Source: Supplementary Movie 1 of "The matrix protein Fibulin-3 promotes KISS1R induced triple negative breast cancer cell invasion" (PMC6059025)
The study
The authors use lentivirus-delivered shRNA to lower fibulin-3 in human triple negative breast cancer cell lines, and compare these cells with scrambled-shRNA controls in tests of migration, invasion, signalling and lung colonization in mice.

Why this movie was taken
It is the time-lapse of the scratch assay. MDA-MB-231 cells were grown to confluence in a 12-well plate, scratched with a sterile pipette tip and kept in serum-supplemented medium. Top panel: cells stably expressing scrambled control. Bottom panel: cells stably expressing fibulin-3 shRNA (which of the two constructs is not stated). The view is greyscale transmitted light, with no fluorescent marker shown; the empty vertical band in each panel is the scratch. Images were taken every 15 min for 18 h on an Olympus IX-81 microscope (73 frames). No clock or scale bar is visible in the frames seen.

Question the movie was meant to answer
Does lowering fibulin-3 change how the cells move into the scratch, compared with control cells?

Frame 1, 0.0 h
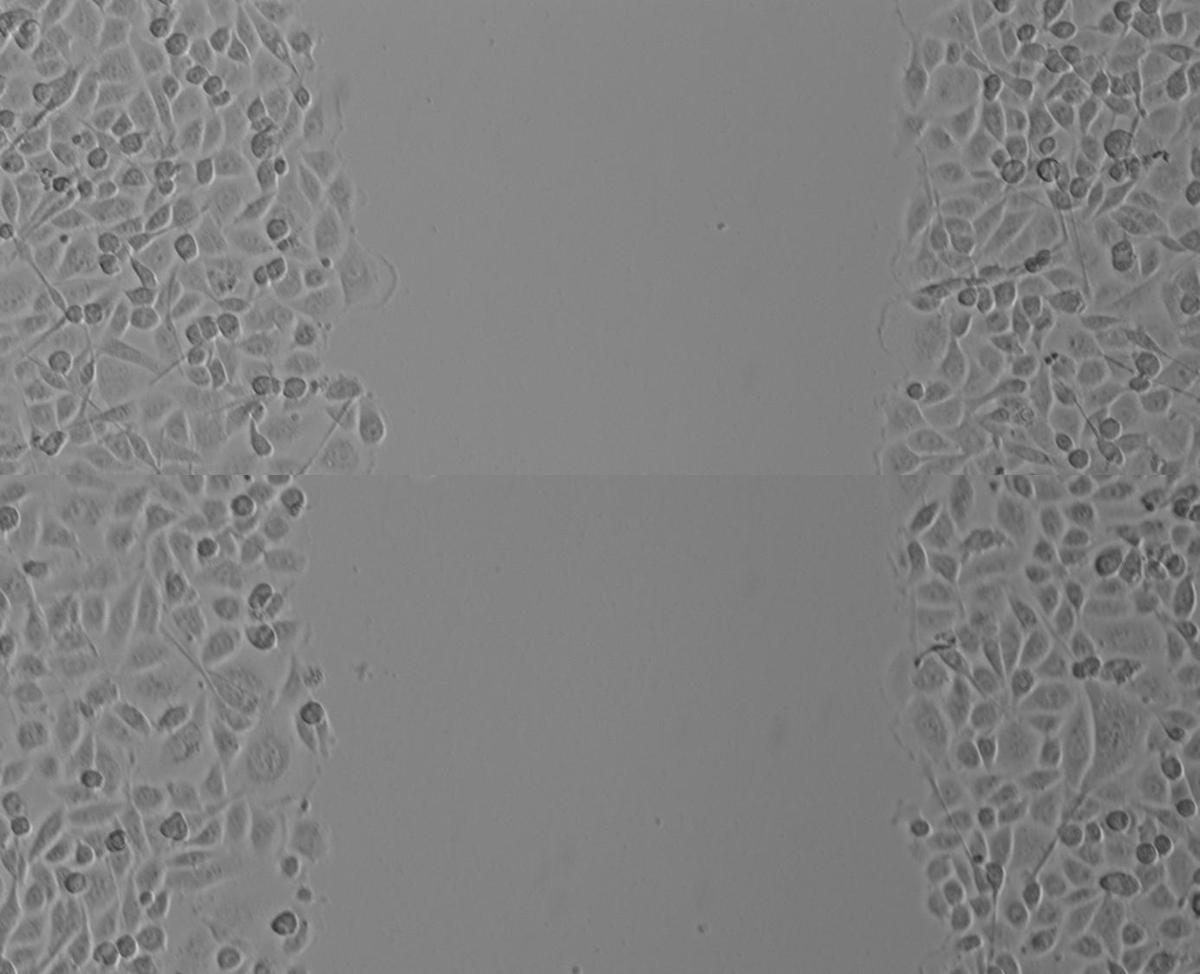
Two sheets of MDA-MB-231 cells have just lost their neighbours along a scraped strip, and each sheet now has a free edge. These are mesenchymal breast cancer cells known to have little E-cadherin, so they usually advance as loosely connected individuals rather than as a tight epithelial sheet. Release from crowding lets Rac and Arp2/3 drive actin into a lamellipodium on the open side, while integrin adhesions and myosin pull the body forward. Serum supplies growth factors, so division could also add cells over 18 h.

Fibulin-3 is a glycoprotein the cells secrete into their own matrix and medium. The knockdown tests whether that supply affects protrusion, speed or direction of movement; the cells could respond through adhesion or through receptor signalling.

At this point both gaps are cell-free and similarly wide, the knockdown one perhaps slightly wider, so progress should be judged against each starting edge. Most cells are spread and polygonal or spindle-shaped; the round, refractile ones are probably dividing or loosely attached. Some control edge cells already extend a broad, thin lamella into the gap, suggesting polarization has begun. The knockdown's left sheet looks somewhat sparser, with several very large, flat cells, a density difference that could itself influence migration. No movement can be judged yet.

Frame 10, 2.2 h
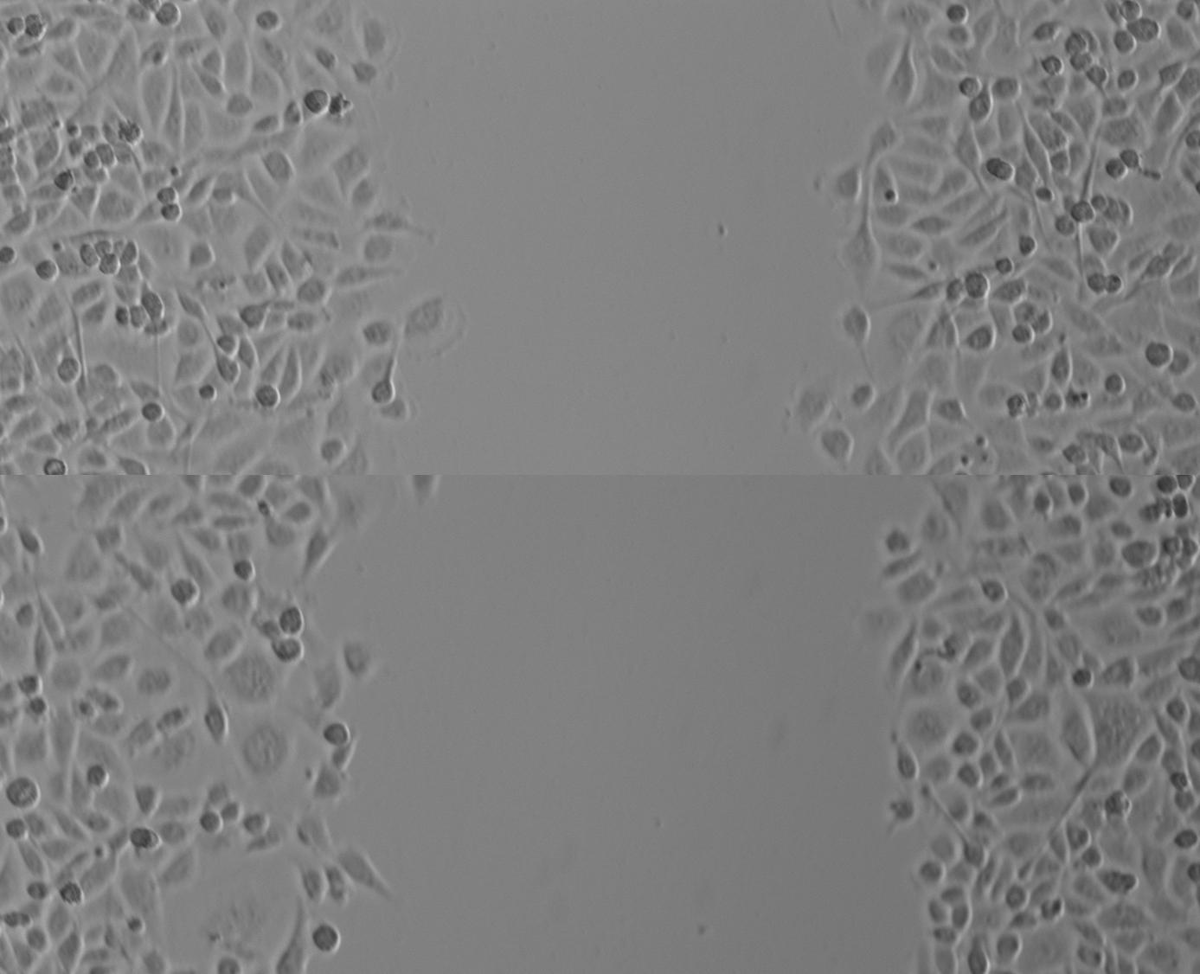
Both sheets are now moving into the scratch, and the control cells are ahead. Control cells have advanced from both edges, mostly as individuals. The broad fan-shaped cell kept its lamella facing the open space and drew its body forward until it left its neighbours behind, a sign of sustained actin protrusion coupled to rear release. On the opposite edge, several control cells also lead or have separated, some trailing thin tails where rear adhesions probably still hold. This loose escape fits the weak cell-cell adhesion expected of this line.

The knockdown's lag is one-sided so far. Its left edge has come about four-fifths as far as the control's left edge, so motility is clearly not abolished, but its right edge has gone only about a quarter as far as the control's right, and least in its lower part. The huge flat cells hardly move. Lower fibulin-3 could be weakening persistent protrusion or adhesion turnover. Sparse packing is a poor explanation for this early lag, because the lagging right sheet is the dense one. Two hours is too short for division to explain much of the control advance.

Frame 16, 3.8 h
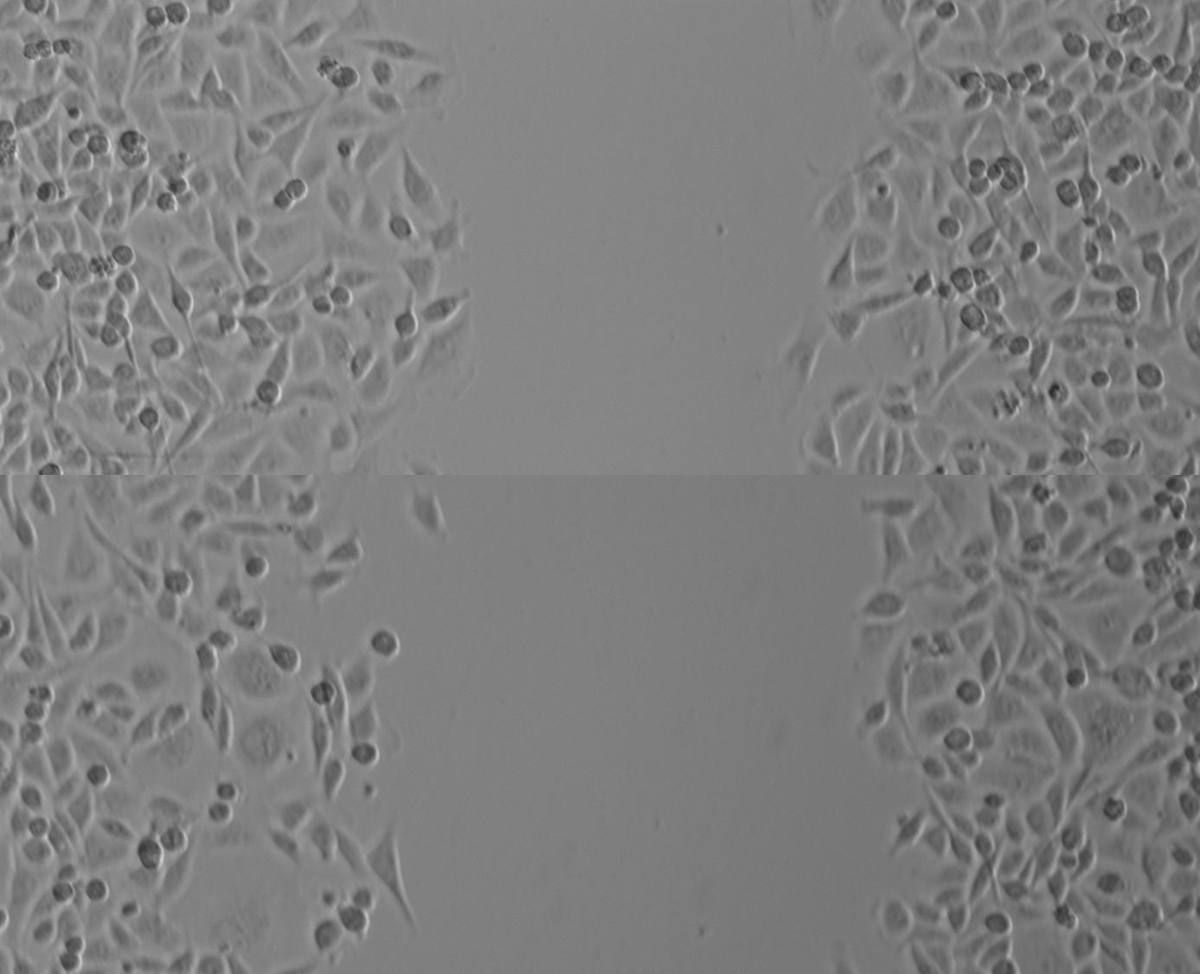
The control cells are consolidating their lead. On the left, followers have drawn level with the early fan-shaped leader, which has slowed, so the ragged front is now broader and better filled. On the right, the foremost cell has gained little while its neighbours spread behind it. Loosely coupled cells probably follow here because each finds free substrate in turn, rather than being pulled. One cell behind the left edge rounded and split in two, so division does contribute, but a single pair cannot explain the whole front's advance.

The knockdown gap remains clearly wider, yet its right edge, nearly stalled earlier, has now moved forward, including the lower part. That suggests slowed or delayed migration rather than a block. On the left, an isolated cell slid along the gap rather than across it, and another rounded up ahead of the sheet, perhaps entering mitosis. Poorer directional persistence is possible, but a few cells cannot establish it, and the sparse packing there remains a confounder.

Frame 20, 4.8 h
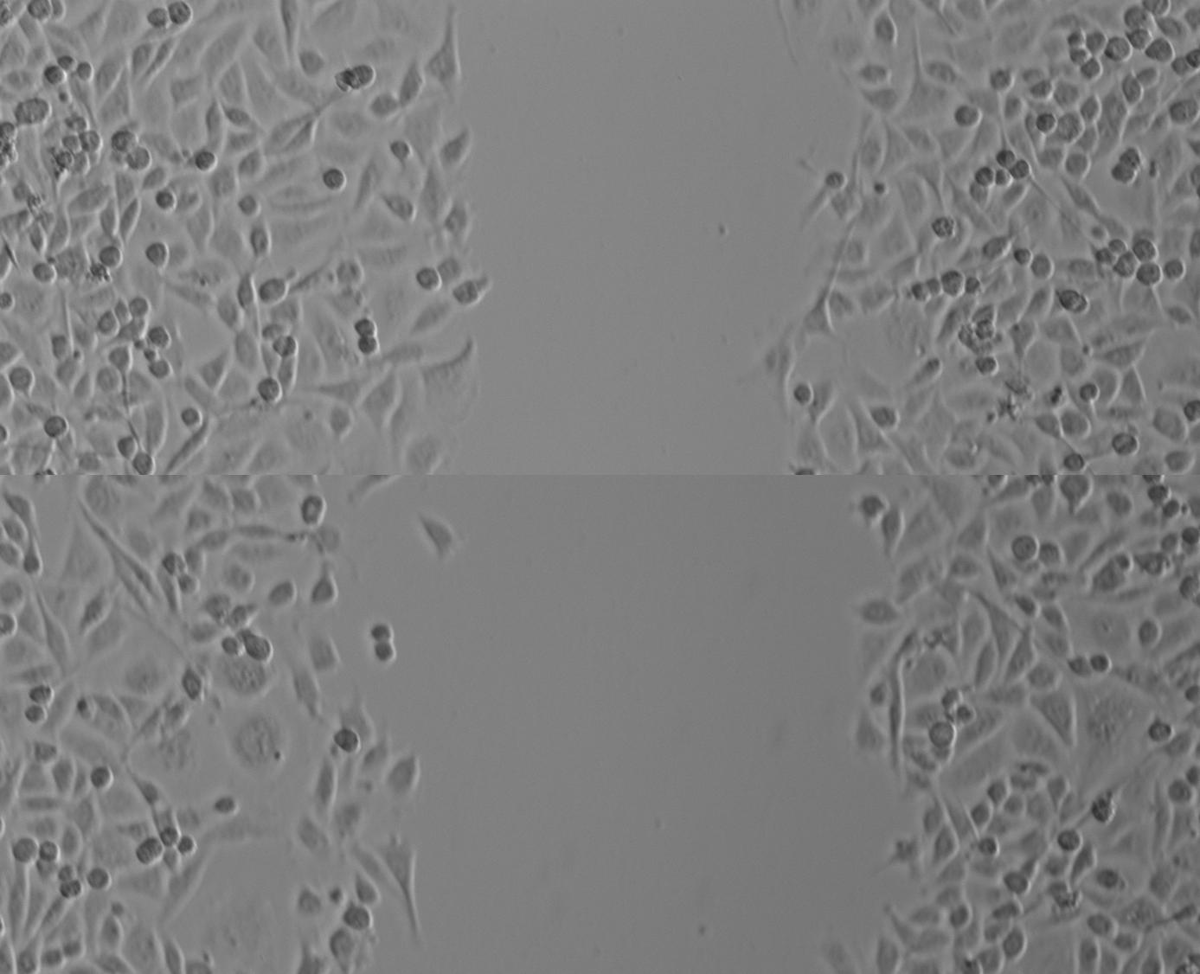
Control cells close the gap faster in this hour than before, narrowing it by about 15% while the knockdown gap shrinks by only about 2%, and they do so through advances by many edge cells. On the right, the elongated control leader has moved further into the gap, and neighbours along that edge have extended thin processes. On the left, the upper part of the front comes forward and draws level with the earlier leaders lower down. This shared advance fits repeated lamellipodial extension followed by contraction and rear detachment, with cells out of step with one another.

In the knockdown, the cell that had rounded up ahead of the left sheet has split into two, so it was indeed in mitosis. The daughters are still round and have not resumed crawling, so this cell's pause reflects the cell cycle rather than failed motility. Another left-edge cell has emerged into the gap, while the isolated one still slides mainly along it. The right edge has barely moved, consistent with weak net advance, although one hour is too short to separate lower speed from poorer persistence.

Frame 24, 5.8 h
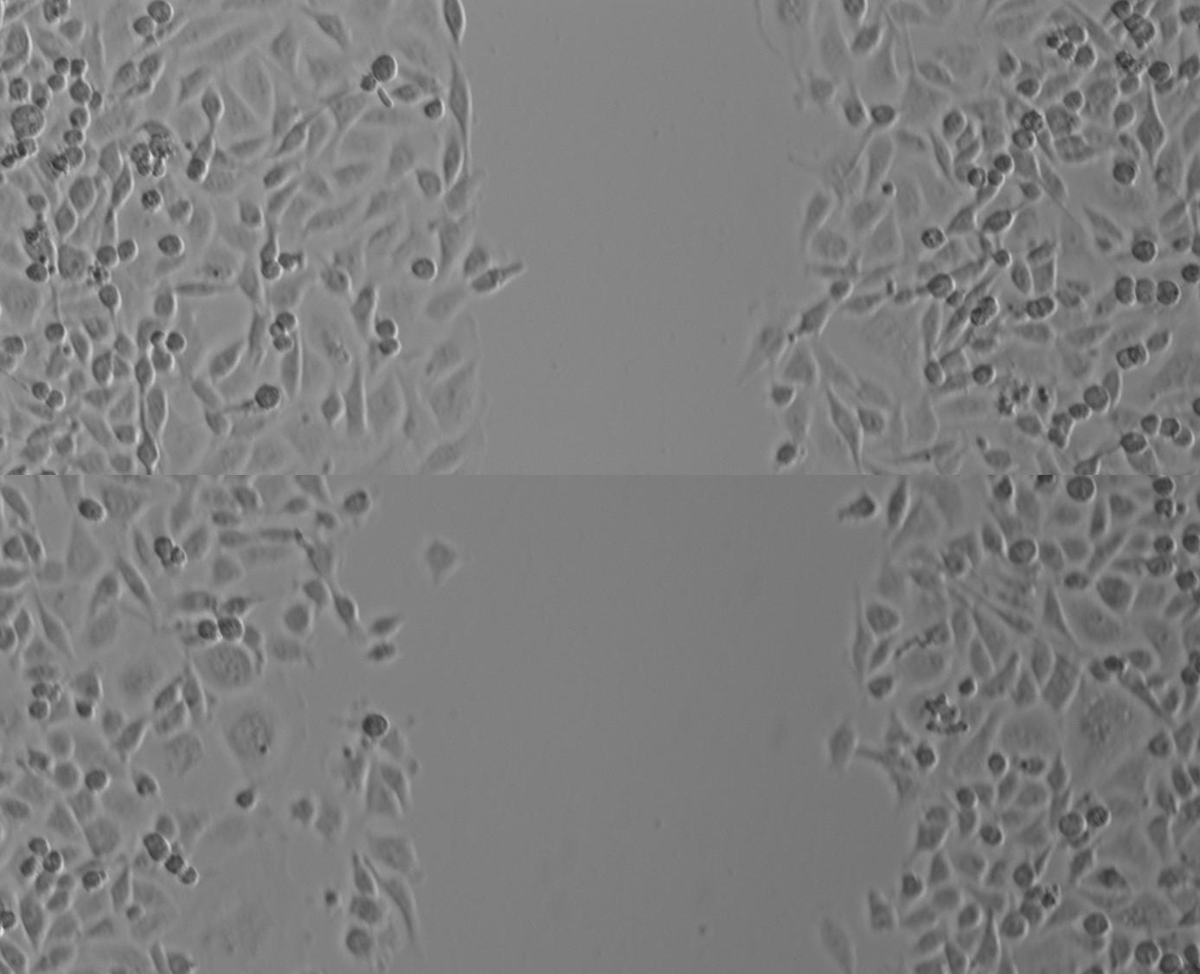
Knockdown cells can still rebuild adhesions and protrude after division: the two round daughters ahead of the left sheet have flattened into short spindles pointing across the gap, with spreading already under way within about half an hour. Lower fibulin-3 therefore does not abolish attachment or spreading. They have gained little ground, though, and the isolated cell near them still drifts along the gap, its shape now compact with no clear leading side. On the right, one knockdown cell has come forward of its neighbours, and another behind it extends several processes at once, but most of that edge has hardly advanced.

Control progress is also modest this hour. One left leader pushes a narrow process into the gap, lower cells spread thin lamellae, and upper ones stretch along the edge instead. The control gap stays narrower, mostly from earlier gains.

Cells behind the front in both populations have become clusters of blebs, probably apoptosis, so loss as well as division affects cell number.

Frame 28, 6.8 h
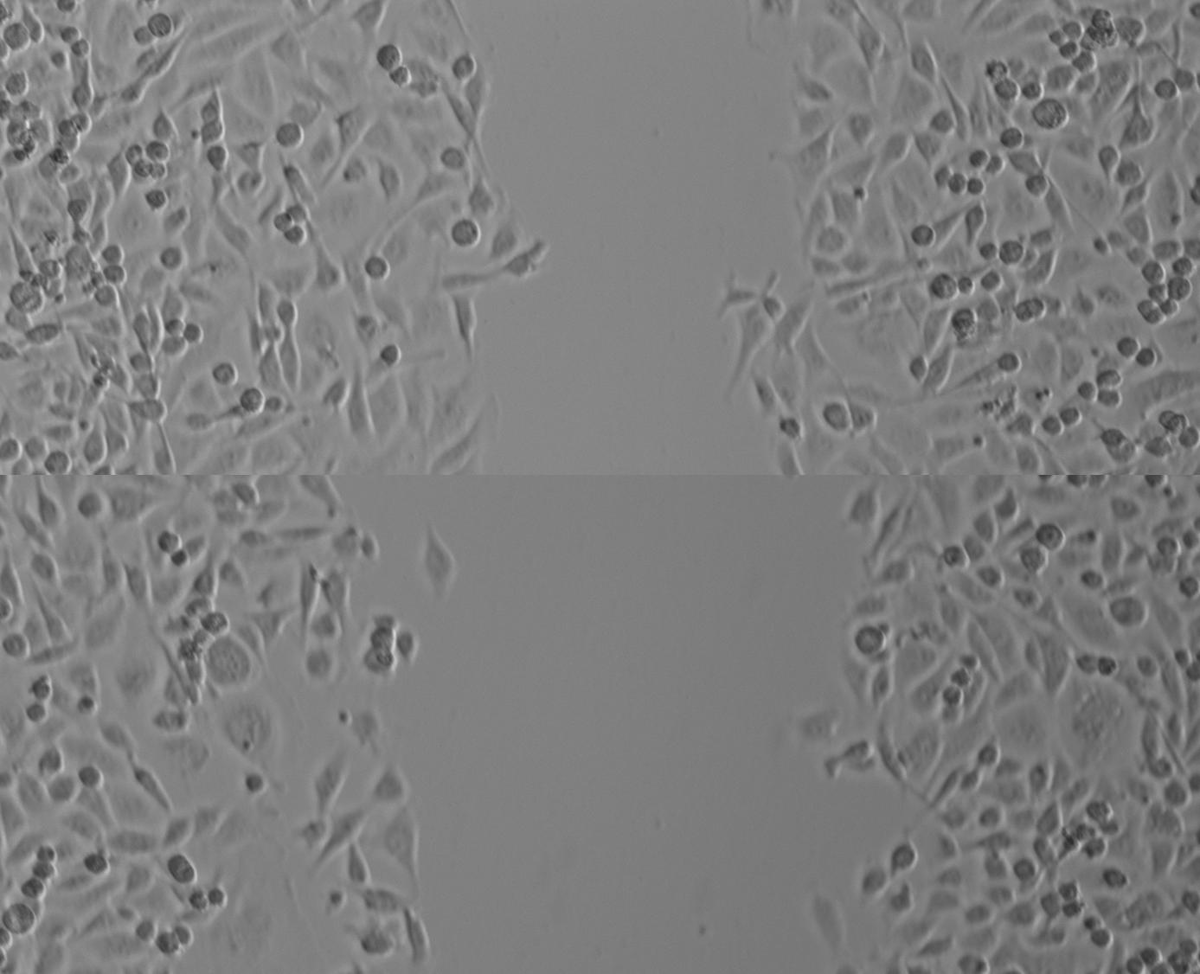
Control cells are now closing the gap mainly through a few leaders from both edges rather than the whole front. The left leader has pushed its broadened tip further out with an elongated cell close behind, while opposite it a loose group has extended branched processes and crept forward; much of the remaining edge has barely advanced. This suggests sustained protrusion in a small, persistent subset. A cell at the left edge has newly rounded and enlarged, probably for mitosis, so it has stopped crawling for now.

Knockdown cells are active, but much of their effort adds little closure. On the left, a round cell travelled along the edge and joined the two daughters, which now look compact again, so their earlier spreading was incomplete or short-lived. The isolated cell has stretched parallel to the gap without crossing it. On the right, the leader and the many-branched cell did move inward, confirming retained motility. Reduced directional persistence or weak adhesion would fit, but sparse packing on the left could contribute too.

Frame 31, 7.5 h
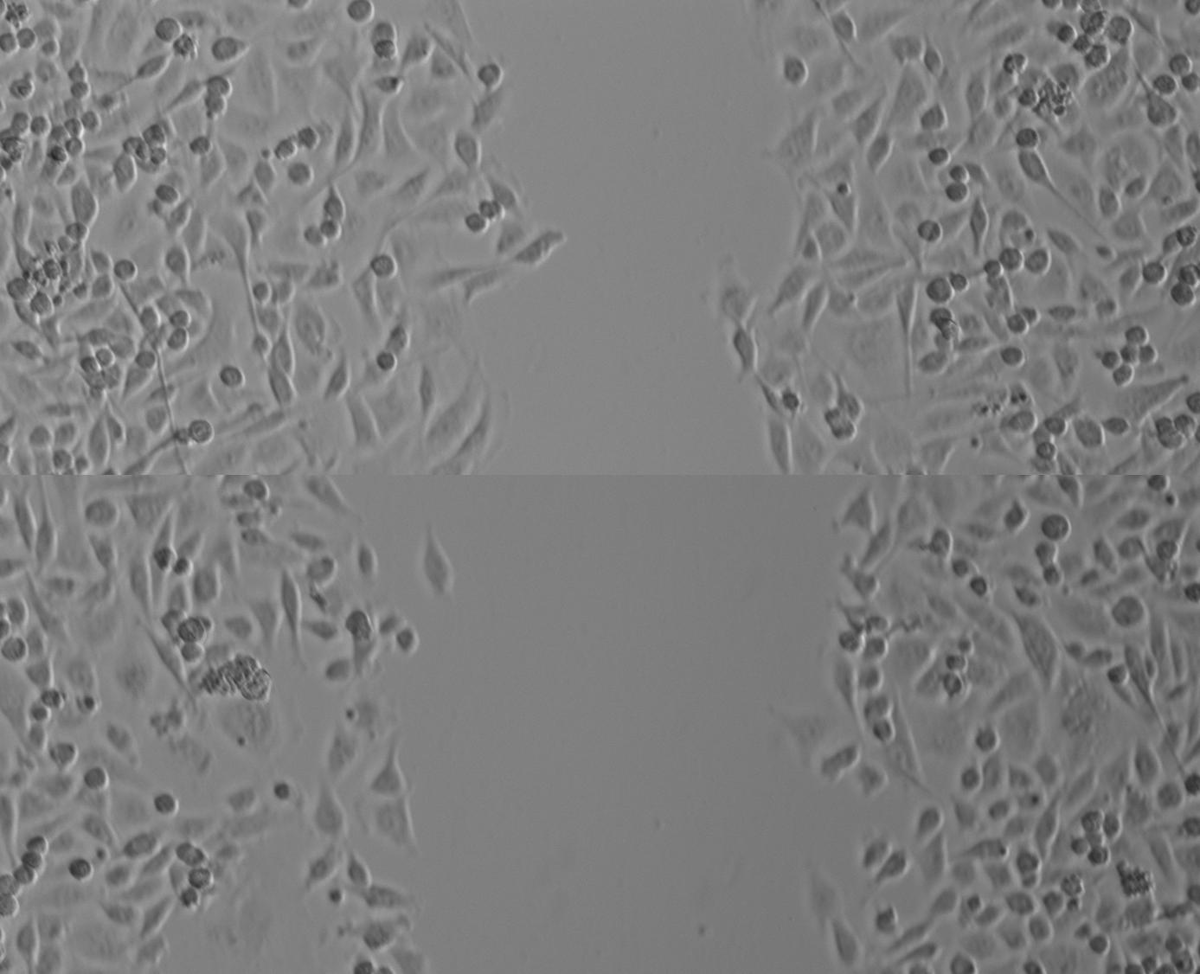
Over these 45 minutes, control cells gain little ground while division and death change both populations. The enlarged control cell at the left edge has divided into two round daughters, confirming mitosis; its pause was therefore a cell-cycle event. On the knockdown's right edge, a large rounded cell has also been replaced by a cluster of smaller round cells, probably its progeny.

One of the very large, flat knockdown cells behind the left edge became a mass of blebs within 15 minutes, and a large round control cell collapsed similarly. Actomyosin-driven blebbing during apoptosis fits this speed, perhaps after failed mitosis, but death is clearly not unique to the knockdown.

The control's left leader crept forward, while its opposite group retracted branches, then spread a new lamella with little net gain. The knockdown's right edge spreads a broad lamella and, for once, advances at least as far as either control edge, whereas its left front and isolated cell stay put. Lowered fibulin-3 therefore does not hold back both fronts equally at all times, and this interval is too short to assign either behaviour to it.

